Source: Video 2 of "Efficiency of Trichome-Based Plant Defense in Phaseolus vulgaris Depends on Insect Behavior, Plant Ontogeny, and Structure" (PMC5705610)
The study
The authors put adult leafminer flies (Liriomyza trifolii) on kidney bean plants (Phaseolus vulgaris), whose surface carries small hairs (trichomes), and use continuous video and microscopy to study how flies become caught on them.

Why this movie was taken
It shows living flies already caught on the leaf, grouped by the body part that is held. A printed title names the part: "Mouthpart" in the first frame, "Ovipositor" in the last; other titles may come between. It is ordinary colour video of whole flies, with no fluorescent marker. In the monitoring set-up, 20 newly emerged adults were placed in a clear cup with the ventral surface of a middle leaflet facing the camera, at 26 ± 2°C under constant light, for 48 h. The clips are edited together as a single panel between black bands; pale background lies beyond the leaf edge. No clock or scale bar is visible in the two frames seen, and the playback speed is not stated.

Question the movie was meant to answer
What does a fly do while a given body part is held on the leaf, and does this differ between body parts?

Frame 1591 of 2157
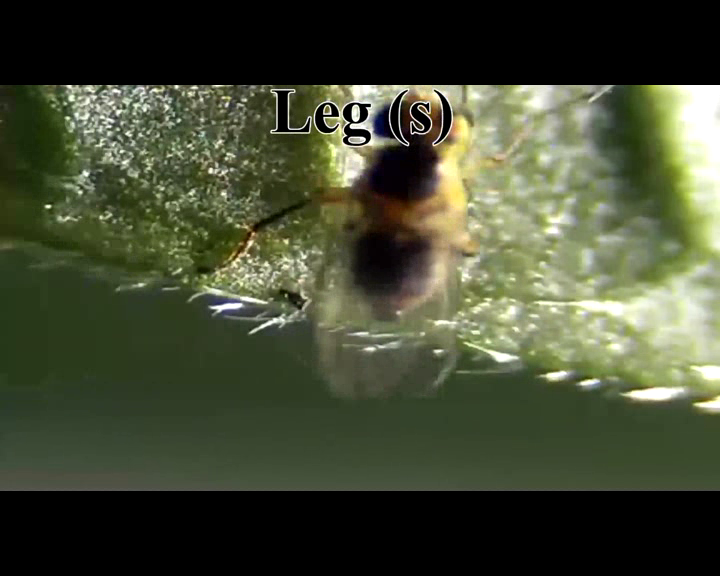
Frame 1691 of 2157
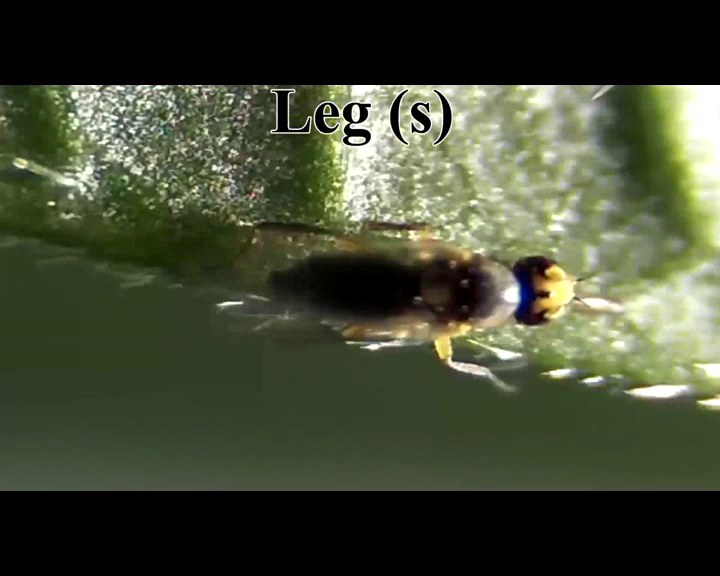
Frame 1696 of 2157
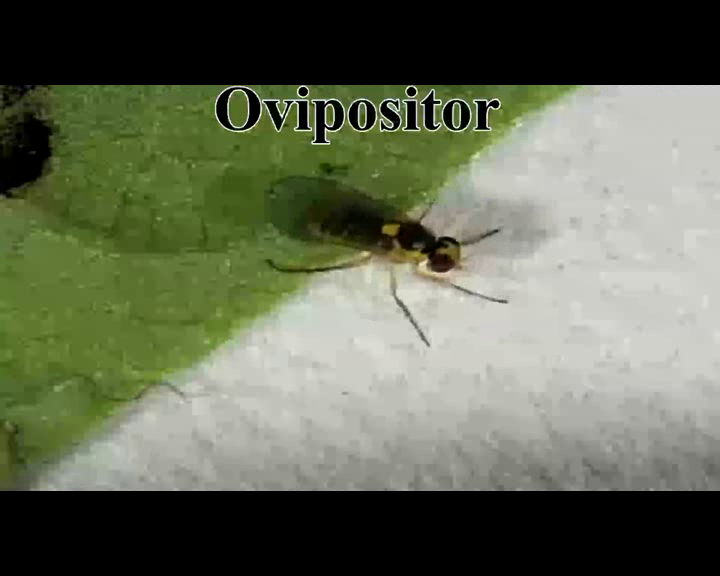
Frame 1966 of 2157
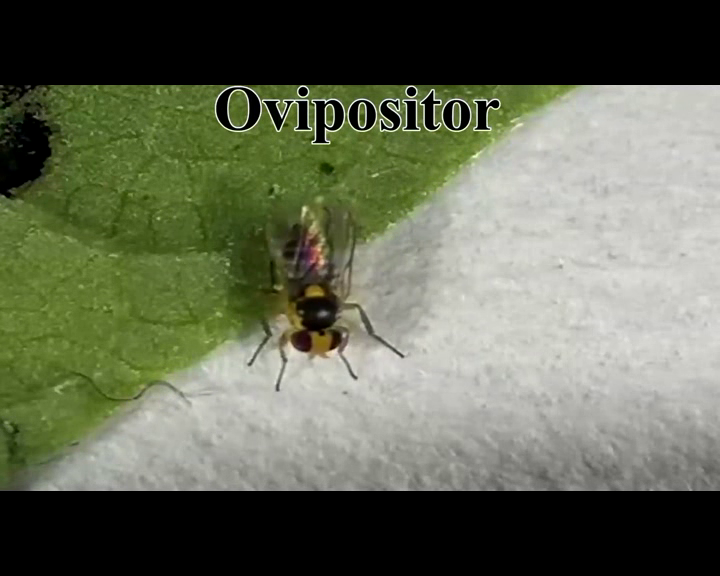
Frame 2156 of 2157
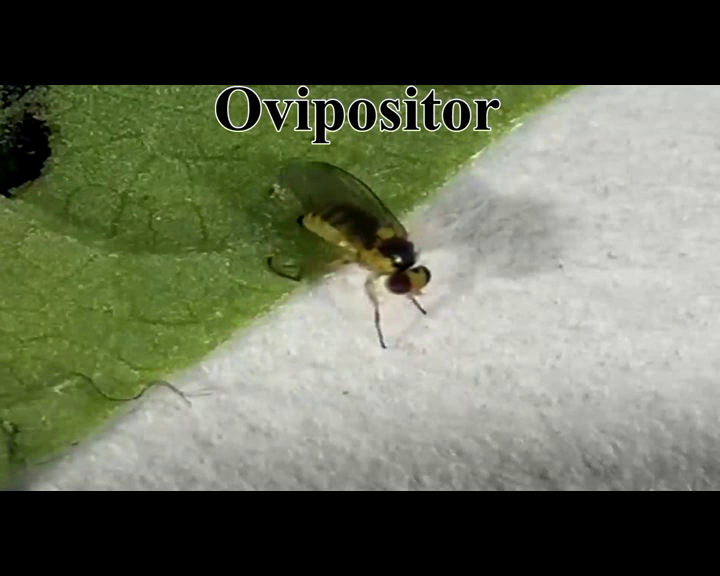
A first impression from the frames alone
The ovipositor-held fly also keeps one hind foot at the same spot, so she may be held at two points. Seen: a dark, hooked hind tarsus lies at essentially the same point on the blade in the sampled frames 1696, 1725, 1786, 2032, 2094 and 2156, although her body turns about a quarter circle and back. In frames 1848-1971 it is hidden in shadow or under the body. A second rearward leg shifts between frames, so not all the feet are fixed. Inference: this foot is either a preferred foothold or a second trichome catch. A leg-plus-ovipositor capture would change the reading of this clip, because the pivot would no longer come from the ovipositor alone. The title names only the ovipositor.

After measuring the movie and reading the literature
Ovipositor-held fly also keeps one foot fixed
In the one clip labelled as a fly held by its egg-laying tube, a hind foot also stays on the same point of the leaf while the body swings, so she may be held at two places, a double catch that a later study counted in about a fifth of trapped leafminers of this species.

Bean leaves carry hooked hairs that catch leafminer flies. In the clip titled "Ovipositor" the first reader noticed a hind foot that seemed fixed. Two decisive tests cannot be run on this film: no trichome can be resolved at the foot, and the abdominal tip is covered by the wings in most samples.

The observation holds, for one fly in one clip. The camera is still. The right hind foot was tracked in 99 of 116 samples, 97 of them within 4 px of one leaf point, while the body swung through tens of pixels. The tarsus points right, then down, then down-right, turning about its tip. The first reader's gap at 1848-1971 is mostly filled: the foot is at the same place at 1885-1905 and from 1917 on. It is undetected at 1849-1881 and weak at 1909-1913, when the wing edge or body lies over or beside the spot; at 1849-1853 the spot looks partly uncovered. A short lift and return cannot be excluded.

The interpretation is favoured, not shown. The spot was occupied in 104 of 116 samples, against at most 54 for the other foot positions tested, and the foot resembles the one in the Leg(s) clip, where the title says the leg is held. Against it, staying put is not special. Another foot of the same fly stayed about 190 frames and then left, and its unbroken stay was slightly longer than any of the hind foot's. In a clip titled "Mouthpart", rear feet also end at one place for about 700 frames, blurred or hidden for part of the time. That fly may be doubly caught as well, or trapped flies may simply keep good footholds. I put a double catch at about 0.6 and a foothold at about 0.33.

The paper's other two movies do not test it: flies in Video S1 are too small, and in Video S3 the foot cannot be followed.

The source paper allowed for several trapped parts in its Methods but plots mouthparts, legs and ovipositor separately. Its Fig. 4 shows an impaled hind pretarsus; Fig. 1 concerns mortality. The nearest paper opened, on the same fly and plant, counted leg-plus-ovipositor capture in 18.2% of 570 entrapped L. trifolii. Nothing new in kind is left here, only a candidate filmed example and a caution that the pivot in this clip should not be credited to the ovipositor alone.

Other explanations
(1) Voluntary foothold or claw grip, including brief lift and return to the same place: about 0.33. For: dwell of about 190 frames by a foot that then left; about 700 frames in the mouthpart-titled fly; hidden interval. Against: pivoting without slip through several body turns while the other feet re-step. (2) Held only by the foot, title wrong or incomplete: about 0.05. For: looks like the Leg(s) foot; abdominal tip cannot be tracked. Against: the tip stays in a small area by eye; authors' title. (3) Dark leaf mark, different feet in turn, or frozen compression patch: about 0.02 together. Against: the spot is continuous with a moving tarsus and disappears when covered; where it can be followed the leg runs to the body's right hind side, and the left hind foot is elsewhere at 1849-1857; tarsus angle changes, only 2113 and 2117 were near-identical frames.

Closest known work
PMC12976177 (Pest Manag Sci 2026; opened at passages; its Fig. S4 not seen): same fly and plant; of 570 entrapped L. trifolii 18.2% were captured by both legs and ovipositor and 21.0% by legs and proboscis. Same: the double catch, counted. Different: no live pivoting fly in the passages read. What is left as new: only one filmed candidate example. PMC5705610 (source, opened): separate leg and ovipositor catches; hind pretarsus impalement. PMC12386534 (opened at passages): bed bugs, 4 of 7 piercings under the pretarsal claws. PMC5665471 (search result only, not opened): force to pierce bed bug tarsi.

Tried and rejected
Camera drift, frozen patches and a leaf mark were rejected. The unbroken-run map did not single out this foot: its longest run is 44 samples (176 frames), no longer than that of the other right rear foot (49 samples), because occlusion breaks it; only total occupancy separates them. The leaf-speck occlusion control was only partly successful. Looking for an absence control in the mouthpart-titled fly gave a result against specificity: its rear feet also stay. The first Mouthpart clip has no comparably constant foot by eye, but the fly blurs and re-steps and was not tracked.

